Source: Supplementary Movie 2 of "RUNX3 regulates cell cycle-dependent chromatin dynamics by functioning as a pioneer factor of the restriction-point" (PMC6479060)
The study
The authors stimulate serum-starved human cells and follow which proteins join RUNX3 over time. They also put RUNX3 back into H460 human lung cancer cells, which carry an activated K-RAS, have inactivated RUNX3, and are wild-type for ARF and p53.

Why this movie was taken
It compares two stable H460 lines side by side. Left panel: H460-ERT2-RUNX3 wt, with normal RUNX3 fused to ERT2. Right panel: H460-ERT2-RUNX3-K94/171R, with a mutant RUNX3 that does not bind its partner BRD2. The inducer 4-hydroxytamoxifen (4-OHT) is used to switch on ERT2 fusions by sending them to the nucleus; related experiments used 1 µM with 10% serum. A drawn dial above the panels, marked 6, 12, 18 and 24 (presumably hours), has a red hand and one red tick whose meaning is not stated. Both panels are black in the first and last frames. Imaging mode, any dye or marker, frame interval and scale are not stated.

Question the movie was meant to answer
After induction, do the cells' appearance, behaviour or number change, when, and does this differ between the normal and mutant RUNX3 lines?

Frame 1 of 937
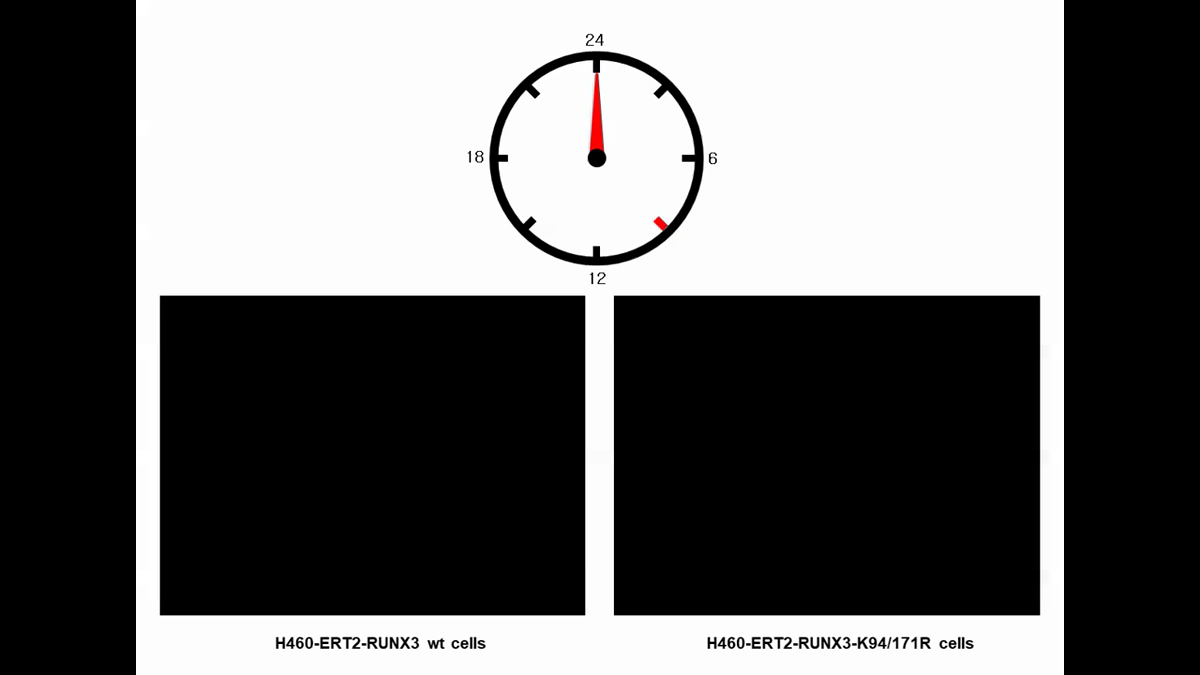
The system is a pair of H460 lung cancer lines, each given back a form of the RUNX3 they had lost. Their activated K-RAS keeps pushing them toward division, while intact ARF and p53 mean that the machinery for arrest or death is still present but not engaged. In normal cells, the restriction point in G1 is where a cell commits to S phase or holds back. RUNX3 is thought to act there with BRD2, a bromodomain protein that reads acetylated lysines, so the K94/171R mutant, with two lysines changed to arginine, probably loses BRD2 because it cannot be acetylated there. Without ligand, ERT2 fusions are generally held by Hsp90 chaperones outside the nucleus; 4-OHT releases them to reach their target genes within hours. The comparison therefore asks whether RUNX3 needs BRD2 to restrain or kill a K-RAS-driven cell, with the mutant line controlling for 4-OHT and for the fusion itself.

Neither line can be seen yet: both panels are blank, which says nothing about cell health or number. The dial hand stands at 24, presumably time zero, and the marked tick at about 9 hours may flag a decision time, though that is a guess.

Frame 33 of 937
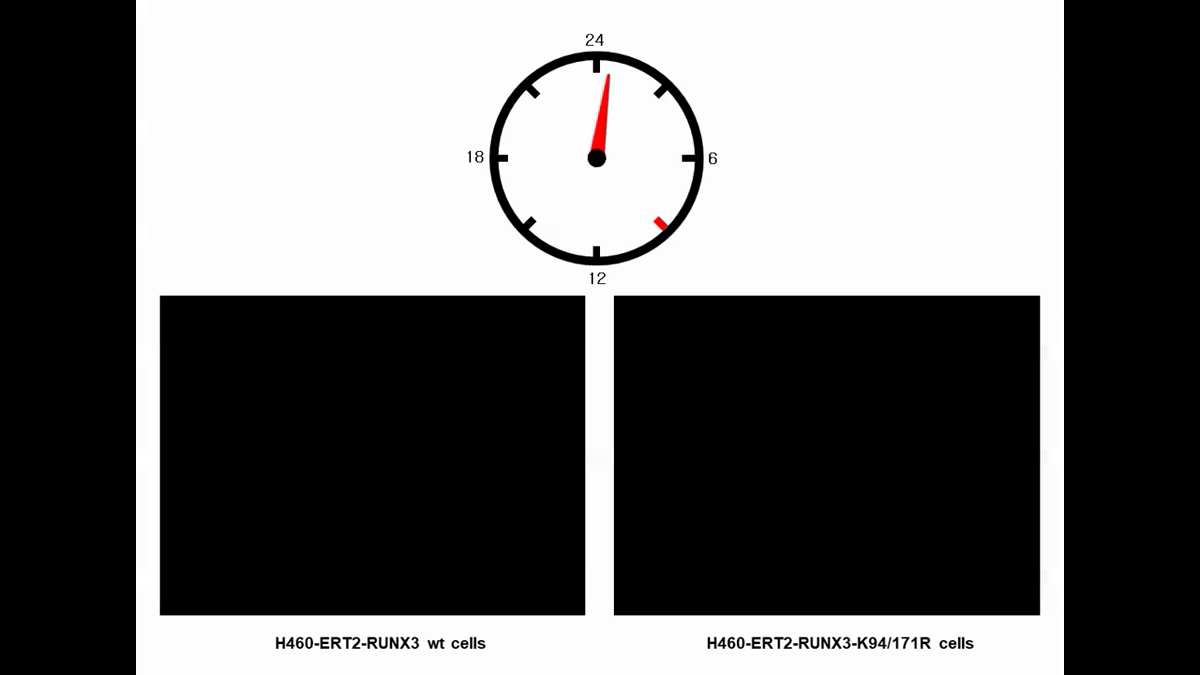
Neither line shows any response yet: about half an hour has passed on the dial, and both panels are still blank, with no cell outlines to compare. If the hand started at the addition of 4-OHT, the drug has probably entered the cells and begun freeing the ERT2 fusions from Hsp90. In other ERT2 systems the fusion starts moving into the nucleus within minutes to an hour, but changes in cell shape or number come later, because target genes must first be transcribed and their proteins must build up. A visible difference between wild-type and K94/171R cells would therefore not be expected at this stage.

The blankness still cannot be read as healthy or unresponsive cells. It could mean that no images are being shown yet or, if the movie uses a fluorescent reporter of death or cell-cycle stage, that no cell has switched it on.

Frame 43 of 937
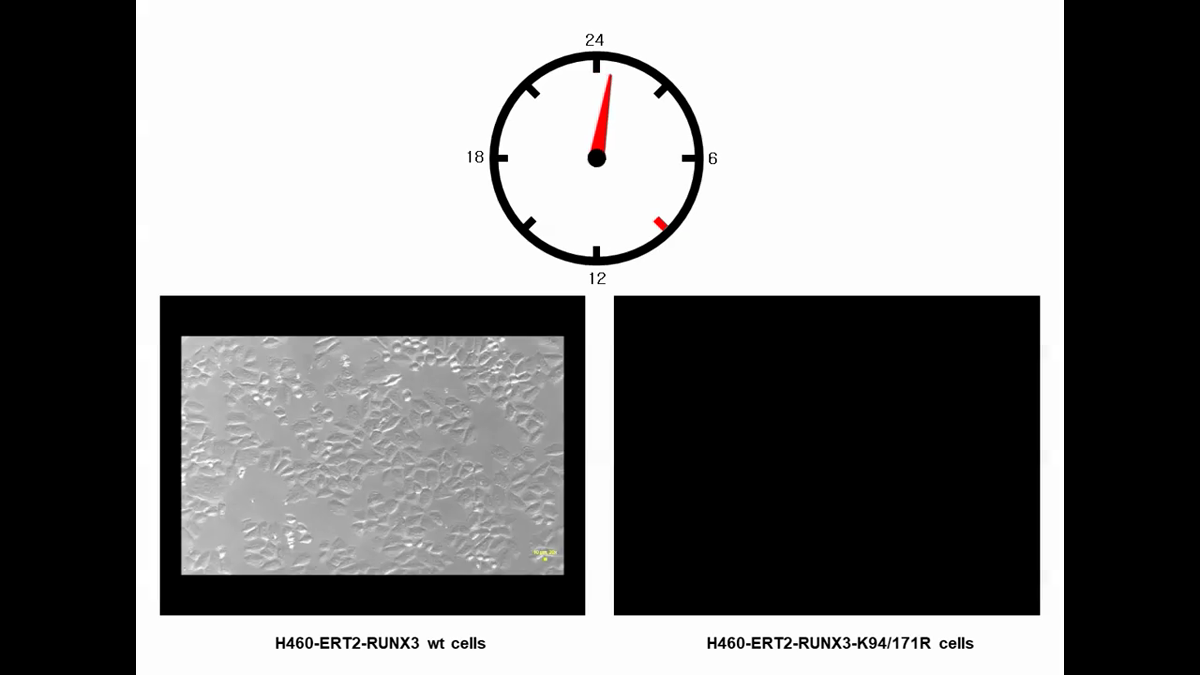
The wild-type RUNX3 cells can now be seen, and they look like a living, attached carcinoma culture. Most are flat and polygonal, pressed together in epithelial islands with open growth surface between them. They are therefore still spread on the dish and have room to migrate and divide, so crowding alone should not stop them. Scattered among them are rounded, bright cells, a few in clusters. In a K-RAS-driven line some are probably in mitosis, when cells loosen their adhesions and round up, but one still view cannot separate these from dying or loosely attached cells. The small irregular bright clumps are more likely dead cells or fragments.

At just over half an hour on the dial, this is best taken as the baseline before RUNX3 target genes could alter cell shape. The relief-like, apparently label-free image makes my earlier idea of a silent fluorescent reporter unlikely. The K94/171R cells are still not shown, so the lines cannot yet be compared.

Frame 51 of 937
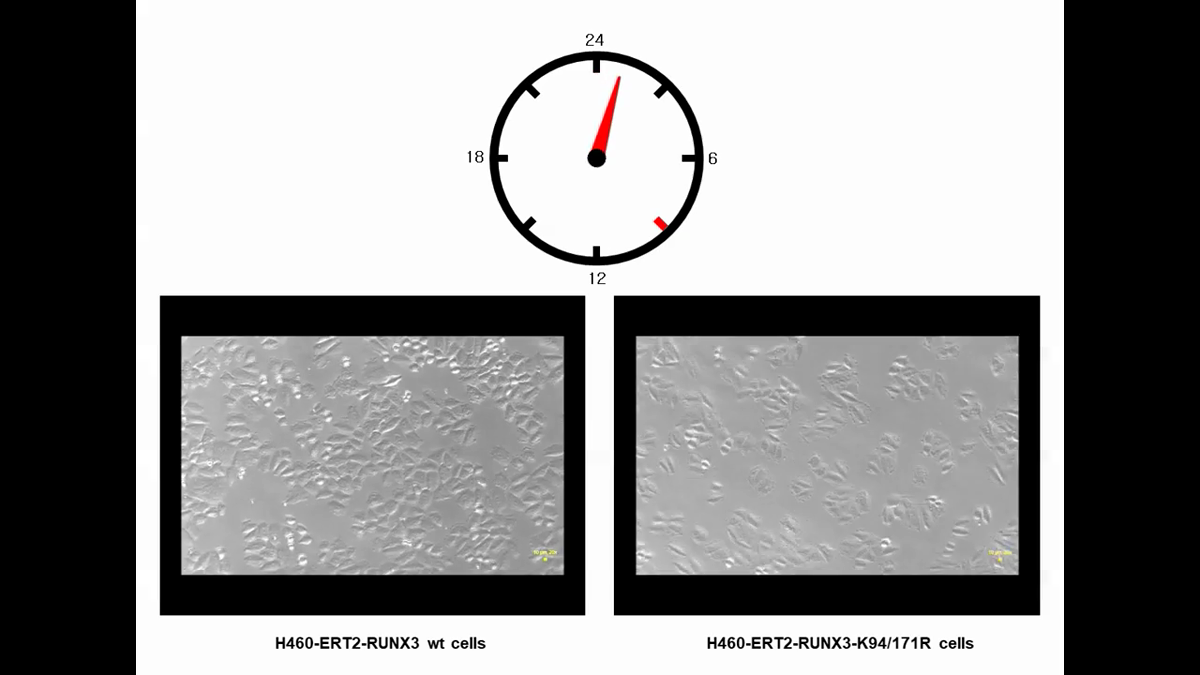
The K94/171R cells can now be seen, and they too are a living, attached culture, with mostly flat, spread cells in small, separate islands. Such islands probably grow when daughter cells stay together after division, helped by cell-cell adhesion. At about one hour on the dial, this line is sparser than the wild-type line and has fewer rounded, bright cells. That is unlikely to be an effect of losing BRD2 binding, since an hour is too short for RUNX3 targets to change cell number. Different plating, growth before the movie or choice of field is more likely. Because the cultures start at different densities, each has to be judged against its own starting point; mutant cells also have more free surface to spread into.

Over roughly 20 minutes, the wild-type islands kept their arrangement, with only minor changes among the rounded cells. There is no sign yet of widespread detachment or death, which fits a response that still awaits transcription.

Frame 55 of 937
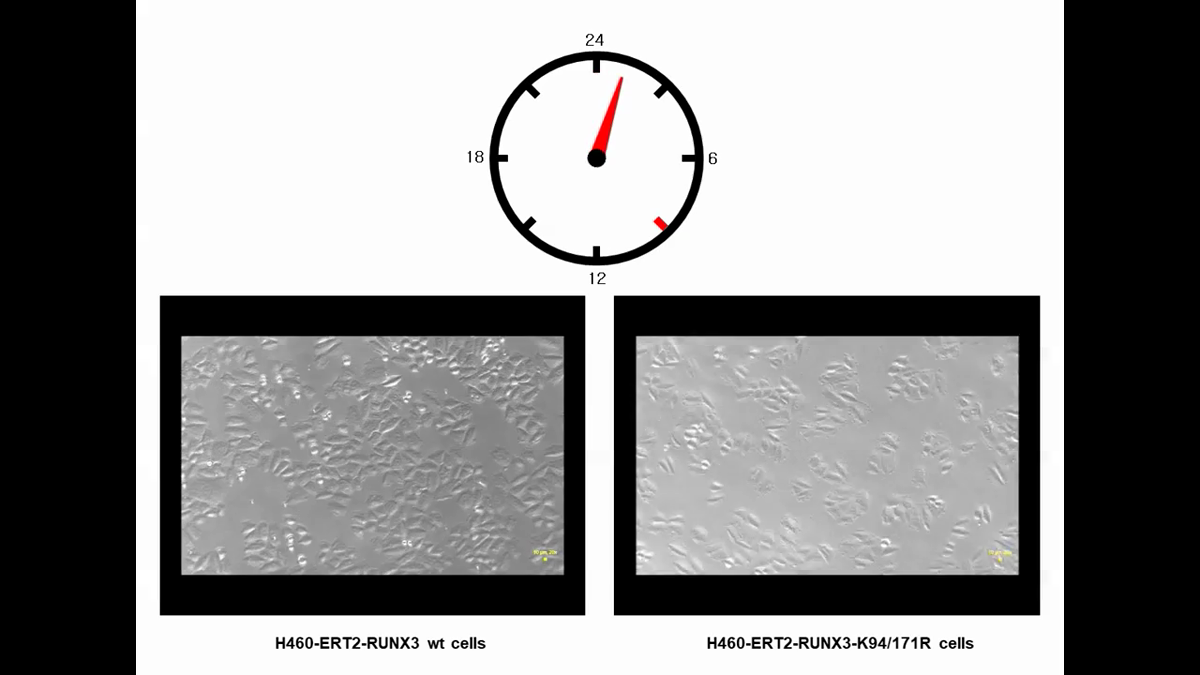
Individual wild-type cells are changing shape within minutes, while the islands around them stay spread and attached. One already rounded cell near the upper edge of the main island becomes a bright, many-lobed cluster and keeps that shape. Such lobes probably form where actomyosin pressure pushes membrane away from a weakened cortex. This happens in apoptosis, but also briefly as cells finish mitosis, so its fate remains open. Lower in the same culture, a bright, bar-like cell pair becomes two small round bodies side by side, more like daughters of a division, though fragmentation cannot be excluded.

The mutant islands also keep their layout, although a few cells in one island look rounder and brighter, so rounding is not unique to the wild-type line. The dial advances only about 10 minutes, to roughly 1.2 hours. If it started at induction, these few events are more likely background turnover in a proliferating, K-RAS-driven culture than a RUNX3 response. They do not yet separate the lines.

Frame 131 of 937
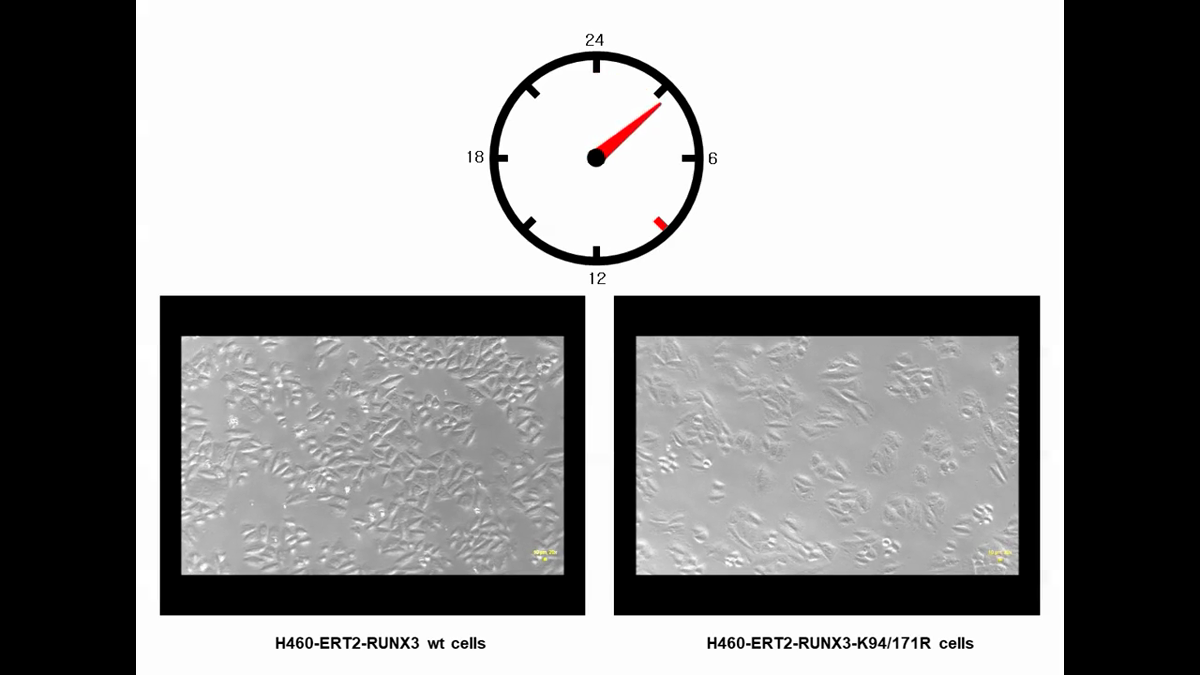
The wild-type cells pass through a wave of division. Between about 1.1 and 3.3 hours many round up, go through a short bright, blebbing stage, separate into two or more smooth bodies and begin to flatten among their neighbours within about an hour. Beside the open space, one large round cell becomes rough and many-lobed, then resolves into adjoining cells that start to spread. Bright rounded bodies become more numerous at first, and by the end many of the early ones have dimmed, most clearly at the upper edge of the culture. Daughters leaving mitosis rebuild focal adhesions and spread again, whereas apoptotic cells rarely recover. The earlier many-lobed cluster has likewise given way to dimmer cells, so a lobed outline alone does not mean death here; membrane often blebs during cytokinesis too.

The mutant cells also round up in new groups in several islands, probably because related neighbours cycle nearly in step. Cells dividing now passed their restriction point hours earlier, so these divisions cannot yet test RUNX3-BRD2 control; that may show when the daughters cross G1. Neither line shows general loss of cells.

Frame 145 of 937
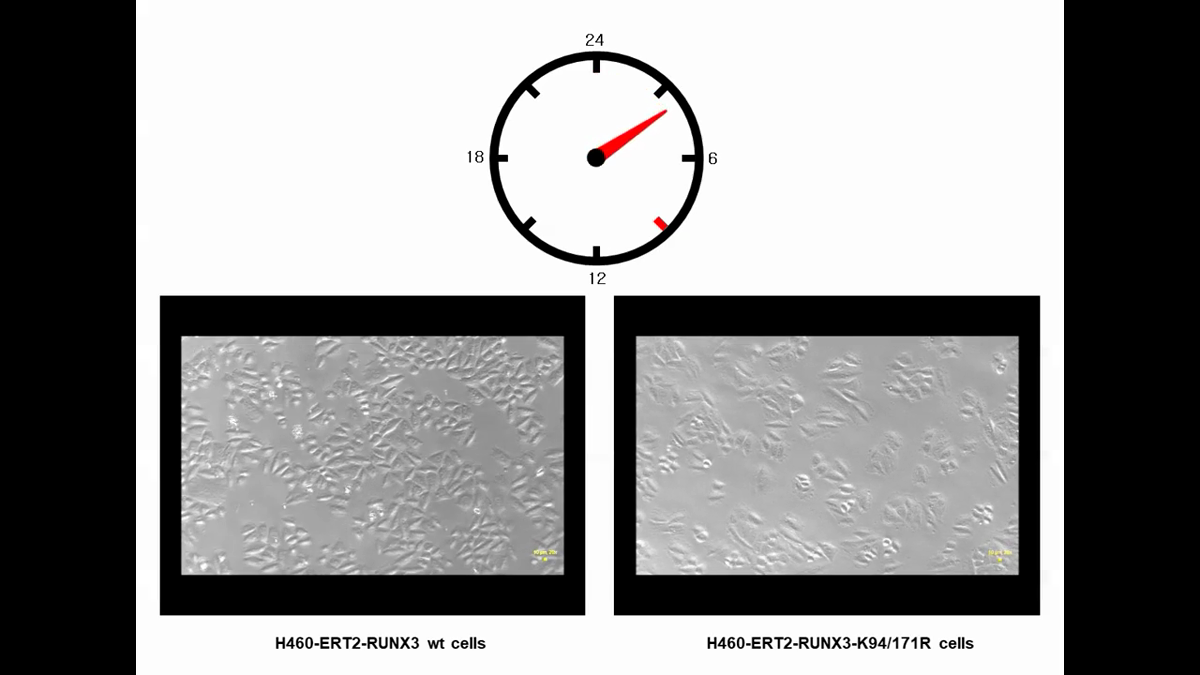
Some wild-type cells now look more like they are dying than dividing. In the left part of the culture and lower down, compact bright cells turn into rough, many-lobed clusters, and at least two widen and become grainier over about 25 minutes instead of forming two smooth daughters. Sustained blebbing like this fits apoptosis, in which caspases activate ROCK1 and actomyosin squeezes the membrane into lobes. Without a death marker this remains probable only. Division and death may therefore be running side by side.

Most neighbours stay spread, so this is scattered loss, not a collapse of the culture. A K94/171R cell in a central island also contracts into a bright, textured body, while most mutant islands keep their shape. At about 3.6 hours, wild-type RUNX3 could be starting to engage the ARF-p53 pathway, but that is a guess: the denser wild-type culture has more cells in which to see death, and turnover predating any RUNX3 response could explain it.

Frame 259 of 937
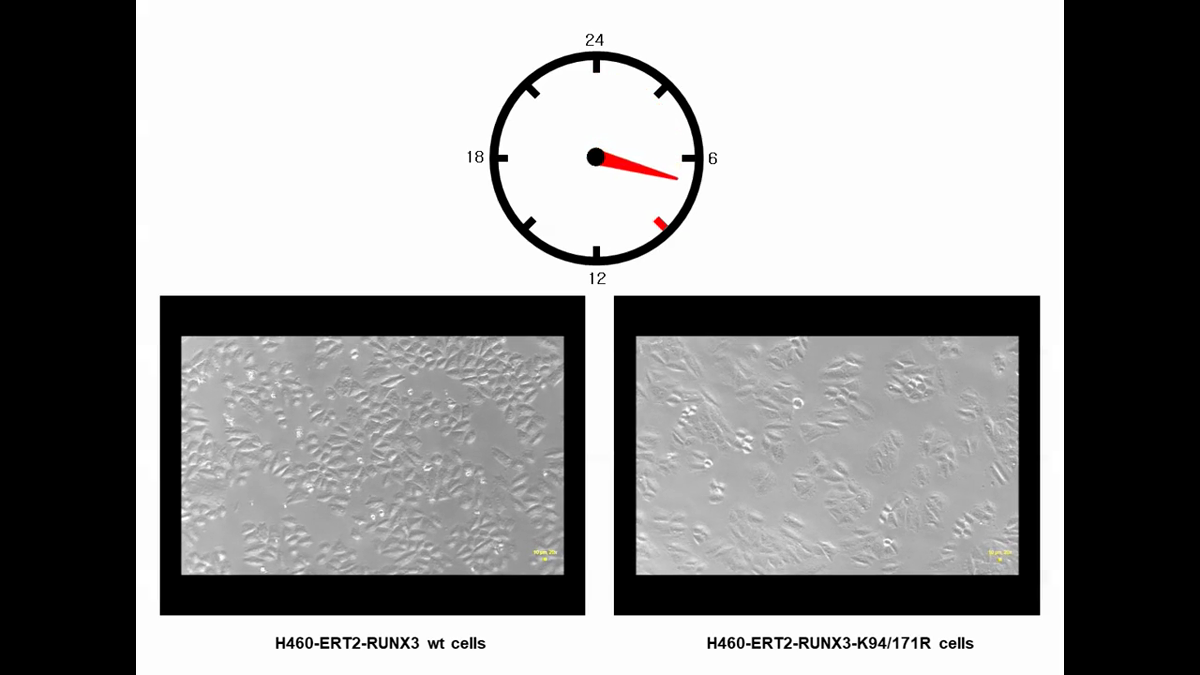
The wild-type wave of rounding dies down between about 3.6 and 6.9 hours on the dial: very bright rounded bodies fall to about half their number, and many of the compact ones that remain or newly appear stay put rather than flattening. Fewer cells seem to be entering mitosis, which a RUNX3-BRD2 block at G1 could cause, but a partly synchronous wave that has simply passed would look the same. The large grainy clusters slowly narrow without respreading, so those cells probably died, while neighbours still cover the islands and there is no widespread death.

The K94/171R cells keep rounding at a roughly level rate. Several rounded cells along the lower edge and in the central island flatten back among their neighbours within one to two hours, while tight groups of small, bright cells appear later beside the left-hand islands. This round trip fits mitosis followed by respreading, and it includes the textured mutant cell, whose spot is again occupied by spread cells. One mutant cell rounds into a smooth sphere and stays that way for more than two hours, longer than a typical mitosis; it may be delayed in division or losing adhesion.

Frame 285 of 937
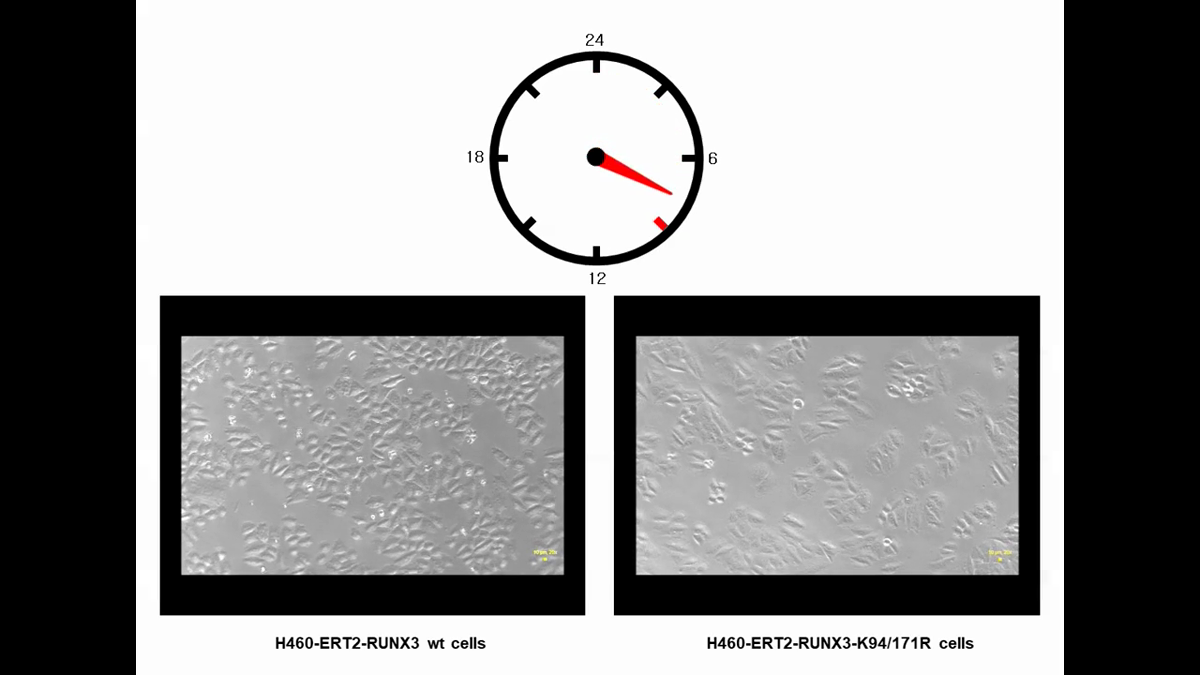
A few more wild-type cells contract and turn lobed, while the surrounding islands stay attached. Beside the open space on the far side of the culture, a cell becomes compact and bright, then takes on a broad, many-lobed outline within about 20 minutes. At the edge of the island above it, another cell shrinks to a small, rough body and its neighbour rounds up. Both apoptosis and late mitosis can look like this, because in each a contracting actomyosin cortex drives membrane blebs, and cells seen dividing earlier in this culture went through a similar lobed stage. The small shrunken cell looks more like death; the broad one needs its later fate. No caspase or DNA marker decides.

The K94/171R cells also change shape: an upper island gains several bright, crowded round cells late in the interval, while one small bright group on the left flattens back. The latter fits respreading after mitosis; the upper island could be dividing or starting to bleb. The isolated sphere remains round, making an ordinary mitosis less likely.

At about 7.7 hours, these few events do not yet establish a difference between the lines.

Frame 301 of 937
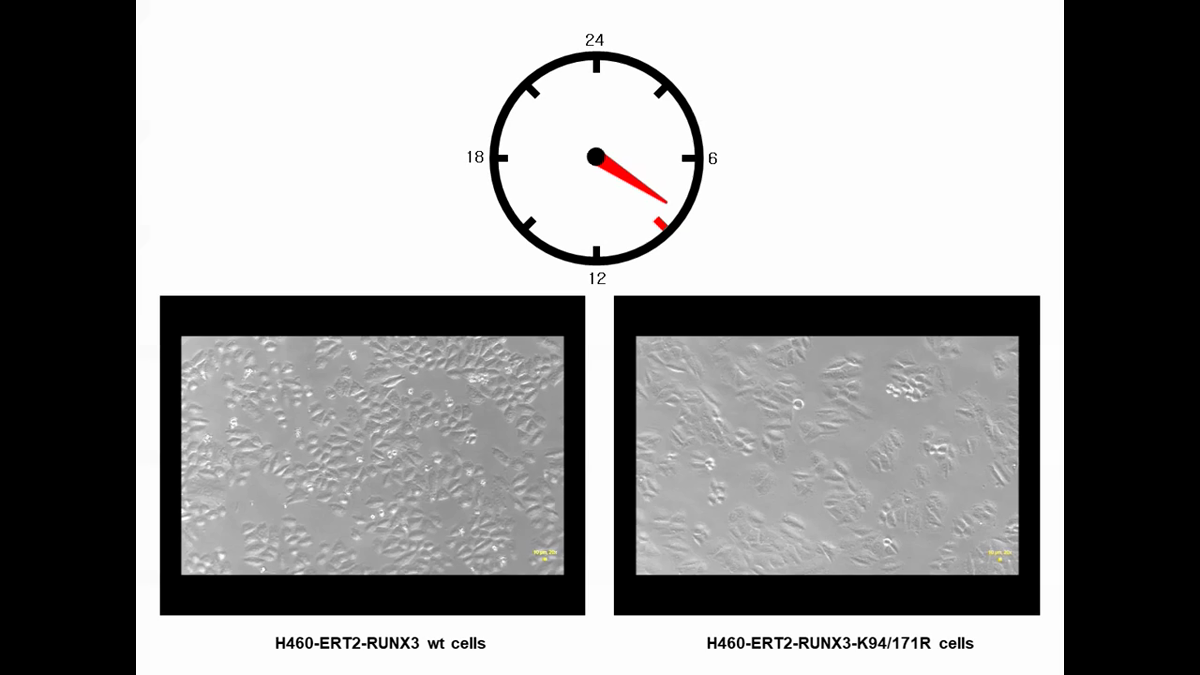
The K94/171R cells are still dividing at about 8.2 hours on the dial, and the upper island that could have been either dividing or blebbing now looks mainly like division. A large round cell at its edge narrows into two lobes and then becomes smaller, adjoining bodies, while the island fills with more small, smooth, rounded cells. This sequence fits an actomyosin ring pinching mother cells apart, with several relatives dividing close together. In a second island farther out, spread cells round up into a bright cluster within about 10 minutes; they may be entering mitosis, but their fate is not yet clear. The isolated sphere still has not divided or respread.

The wild-type culture shows both outcomes close together. The broad, many-lobed cell beside the open space resolves into smooth adjoining bodies, apparently three of unequal size, so it was dividing, perhaps abnormally, rather than dying. At the edge of the island above, the shrunken rough cell stays small and its rounded neighbour now becomes lobed in turn, which fits early death better, though division is not excluded. Most cells of both lines remain spread, so loss of BRD2 binding has no clear visible effect yet.

